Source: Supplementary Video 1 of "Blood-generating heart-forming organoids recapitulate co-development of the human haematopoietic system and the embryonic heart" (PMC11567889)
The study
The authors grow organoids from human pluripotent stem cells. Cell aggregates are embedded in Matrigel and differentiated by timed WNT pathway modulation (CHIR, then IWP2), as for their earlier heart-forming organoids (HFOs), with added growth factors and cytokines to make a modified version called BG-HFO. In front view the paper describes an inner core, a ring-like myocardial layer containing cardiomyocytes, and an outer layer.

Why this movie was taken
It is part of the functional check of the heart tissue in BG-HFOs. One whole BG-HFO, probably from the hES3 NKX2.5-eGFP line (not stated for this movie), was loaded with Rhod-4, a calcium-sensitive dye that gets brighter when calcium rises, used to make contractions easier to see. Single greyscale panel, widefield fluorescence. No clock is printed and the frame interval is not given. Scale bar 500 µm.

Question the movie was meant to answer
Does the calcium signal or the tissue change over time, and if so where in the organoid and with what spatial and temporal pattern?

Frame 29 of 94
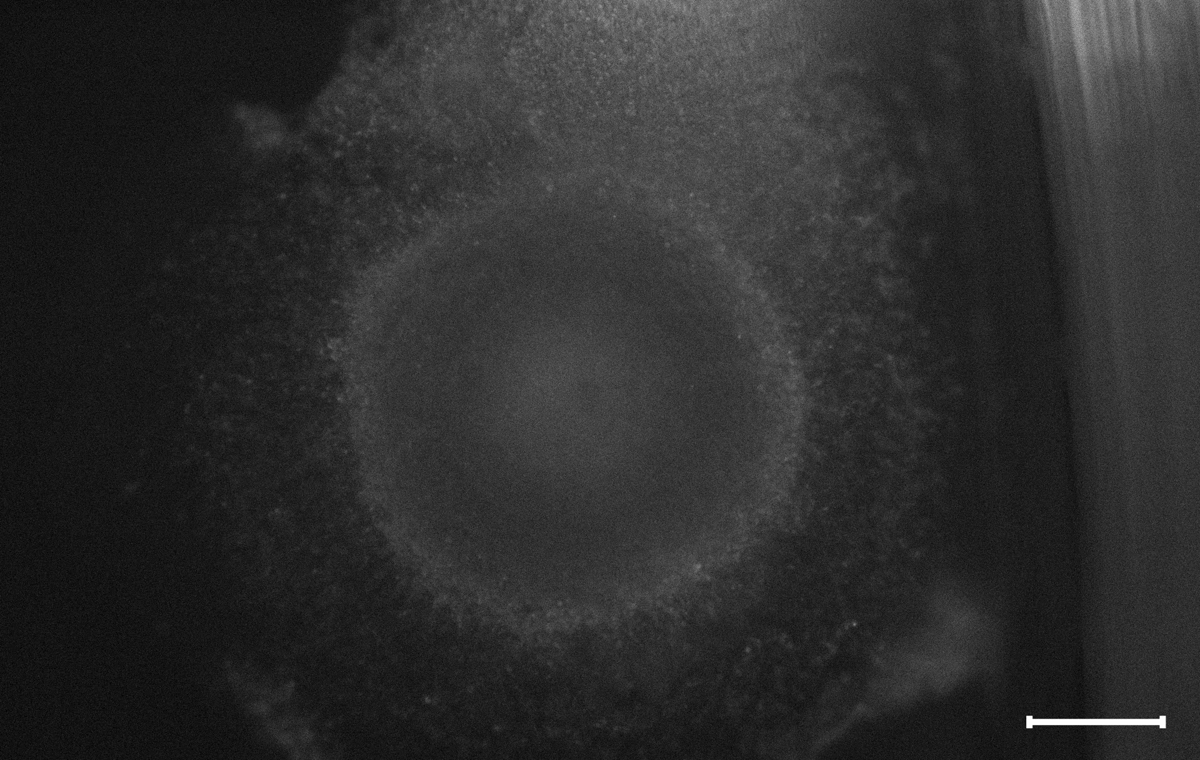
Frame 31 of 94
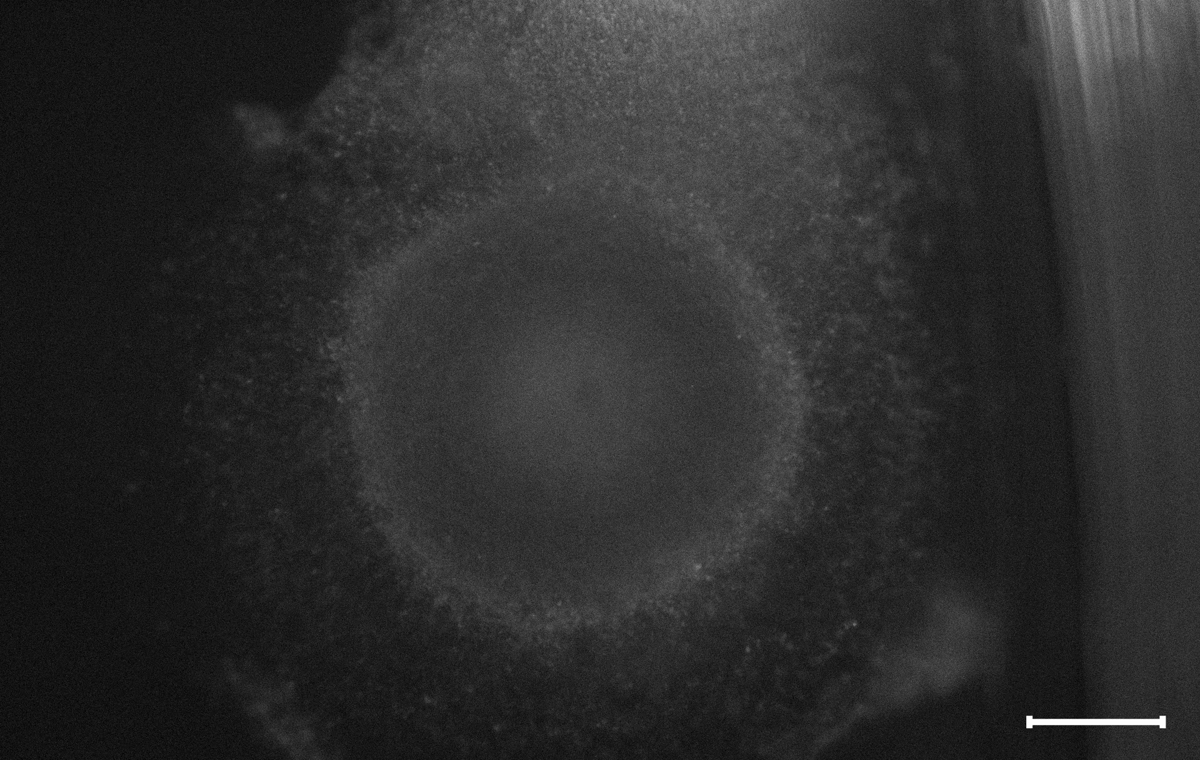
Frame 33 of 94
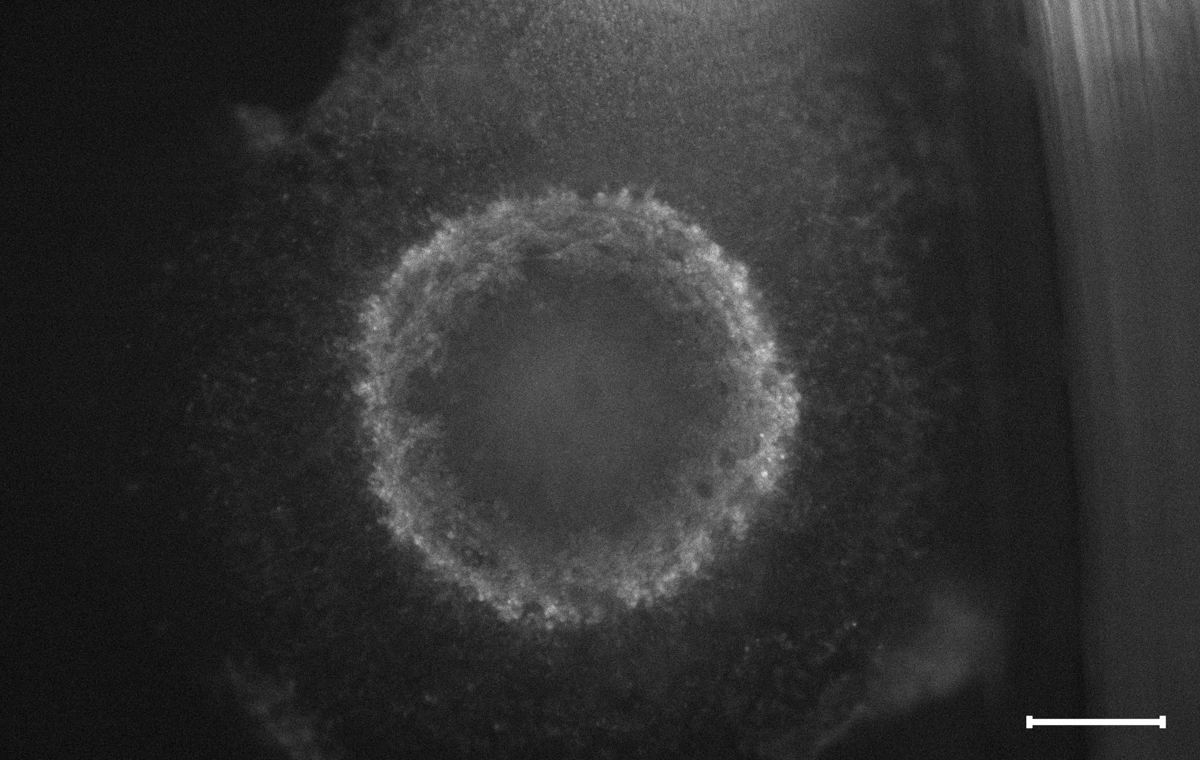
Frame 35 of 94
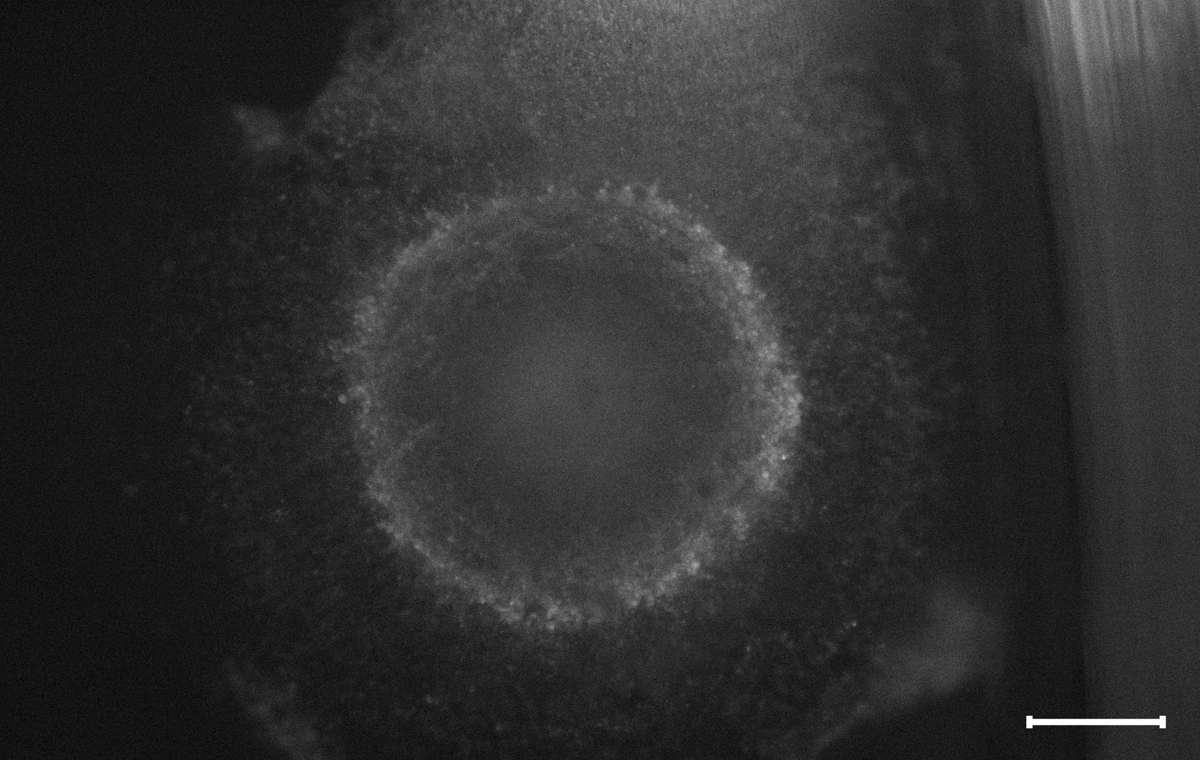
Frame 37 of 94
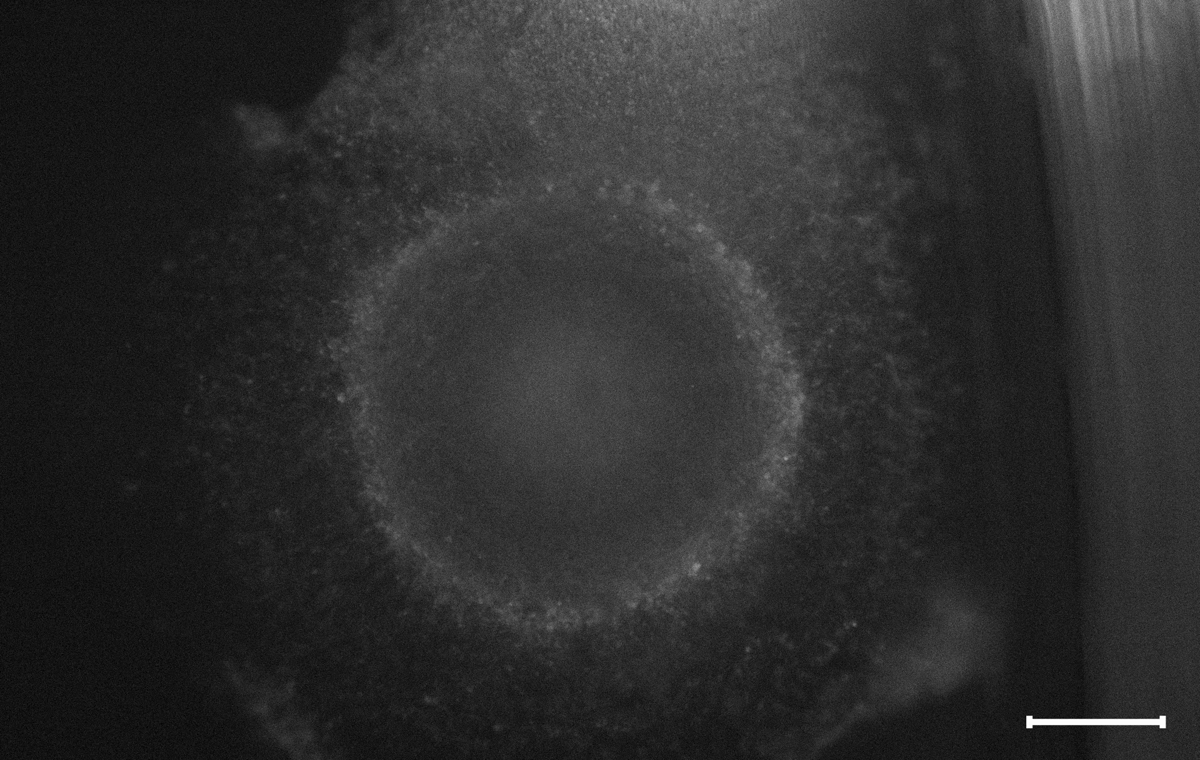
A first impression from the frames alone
Pooling ring beats and rim flashes reveals a possible shared rhythm of about 18 frames: the cluster flashes where a ring beat is missing. Seen: the ring peaks near frames 2, 33, 51 and 88, and the cluster flashes near 20 and 69, both in long pauses. Merged, the events fall at 2, 20, 33, 51, 69 and 88, with gaps of 18, 13, 18, 18 and 19. The cluster flashes about 18 frames after the first and third peaks. The ring itself fires about 18 frames after the second peak, and no cluster flash is seen then. The single cell flares near 18, 35, 49, 72 and 90, each within three frames of one of these events, and its mean gap is also 18. This qualifies my earlier statements that the cell keeps its own time and that the missed-beat idea fits poorly. Inference: ring and rim cells may share a weakly coupled oscillator or chemical/mechanical drive, and the long pauses may be cycles in which the ring did not capture. The gap of 13, the changing order of cell and cluster (cell first at 18-20, cluster first at 69-72), only two cluster flashes and a pattern found after the fact all leave chance open.

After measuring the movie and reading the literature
Shared rhythm of ring and rim cells unsupported
In this one beating heart-and-blood organoid a small cluster and a cell at the rim really do flash with calcium between heartbeats, but their apparent common 18-frame rhythm with the heart ring rests on six events picked after the fact, and most other flashing spots in the same film do not follow it.

The heart ring of this organoid beats irregularly, and just outside its left edge a small cluster and one round cell flash on their own. Do ring, cluster and cell share one clock, with the cluster lighting up when the ring skips a beat? The tests that would settle it, long timed recordings, pacing or ablation, cannot be run on 94 frames.

The events are real. The ring peaks at frames 2, 33, 51 and 88; the cluster flashes at 20 and 69, in 2 of 2 long pauses and at 0 of 4 beats. The cell peaks near 18, 35, 49, 72 and 90, and was already decaying at frame 1, which the first reader missed. Each contraction drags it about 26 µm, so it must be tracked; the flashes survive. Four of the five pooled gaps are 18 or 19.

The shared rhythm is not supported. The pauses are about 31 and 37 frames, and only the second is twice 18; three intervals cannot show a base period (p=0.13). The irregular ring of Video 2 shows none (p=0.52). Ring tissue beside the cluster stays flat in both pauses.

Other spots also flash in the pauses. If one drive lit the rim, they should gather around the cluster flashes. Of 13 strong onsets, 3 do, with 4.7 expected: 0 of 5 in the first pause, 3 of 8 in the second. Adding weak, less reliable onsets gives 8 of 24, with 8.8 expected.

Some results go the other way. Random placing of two flashes gives so many 18-frame gaps in 0.3% of trials, one per pause in 2.6%, and a cluster with its own 49-frame spacing in 9%. The cell's closeness to pooled events has p from 0.02 to 0.11. A far-side cell brightens at 17 and 71 like the single cell, though not at 48. Upper-right ring sectors rise slightly in both pauses, by under 4% of a beat, where single spots flash. I cannot exclude coupling among a few cells, but the pattern was chosen after seeing the data.

The simplest account is local calcium activity not tied to a common clock, beside an irregular ring. Cluster and cell decay about twice as slowly as ring beats. What the cells are is untested; blood and endothelial cells live in that layer. The nearest known result is slow asynchronous single-cell oscillation in the mouse heart crescent before beating. The paper's passages and beating figure mention neither pauses nor rim flashes.

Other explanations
1. Shared weakly coupled oscillator with missed ring beats (about 5%). For: 4 of 5 gaps 18-19, 5 of 5 listed cell events within 3 frames of a pooled event, small local upper-right ring deflections in both pauses. Against: gap of 13, pause of 31 not 36, ring flat beside the cluster, 10 of 13 strong other onsets unaligned.
2. Contraction triggers or resets the single cell (about 8%; cell only). For: dragged 7 px per beat, peaks 2 frames after 2 beats; p=0.036 if the frame-1 event is placed at frame 0. Against: p=0.26 without it; fires in both pauses with no contraction and before beat 51.
3. Long-range drive linking the single cell and (758,291) only (about 3%). For: 17 and 71 in both. Against: (758,291) silent at 48 when the cell fires; about one such double match expected from about 15 sites (rough estimate).
4. Motion, focus or lamp artefact (about 2%). Against: tracking keeps the flashes, no motion in pauses, outer zone steady to about 0.15 grey levels from frame to frame, no repeated frames.
The remaining few per cent are other partial couplings.

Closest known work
Nearest: PMC5059139 (opened, keyword passages): slow, asynchronous single-cell calcium oscillations in the mouse cardiac crescent before beating. Same: slow, unsynchronised single-cell flashes in early heart tissue. Differs: mouse, before beating, inside the crescent. What would be left as new is flashing cells at the rim of a beating human organoid, seen in one organoid only; the shared rhythm is not left as new because it is not supported.
PMC11567889 (source, opened, keyword passages): same movie, synchronous beating only.
PMC8192303 (opened, keyword passages): original HFOs with Rhod-4, circular and wave-like beating; no rim flashes in passages read.
PMC8178324 (opened, keyword passages): variable interbeat intervals and synchronisation in hES heart-cell clusters; no non-beating neighbours.
PMC6773847 (opened, no passage matched; abstract only): beat rate variability of hESC/iPSC cardiomyocytes.
Nothing describing rim flashes filling missed beats appeared in titles or openings.

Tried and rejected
Residual-regression searches for off-beat flashes were dropped: on the main movie that approach missed the visible cluster. The Video 2 window search was swamped by the next upstroke and unfollowed. The replacement recovered cluster and cell. Fixed-box traces of the cell dip at each beat because it moves out of the box; tracking fixed this. (758,291) as a second member of the rhythm: silent at 48. Base interval in Video 2: none found. Local capture of the ring by the cluster: none in the adjacent patch.

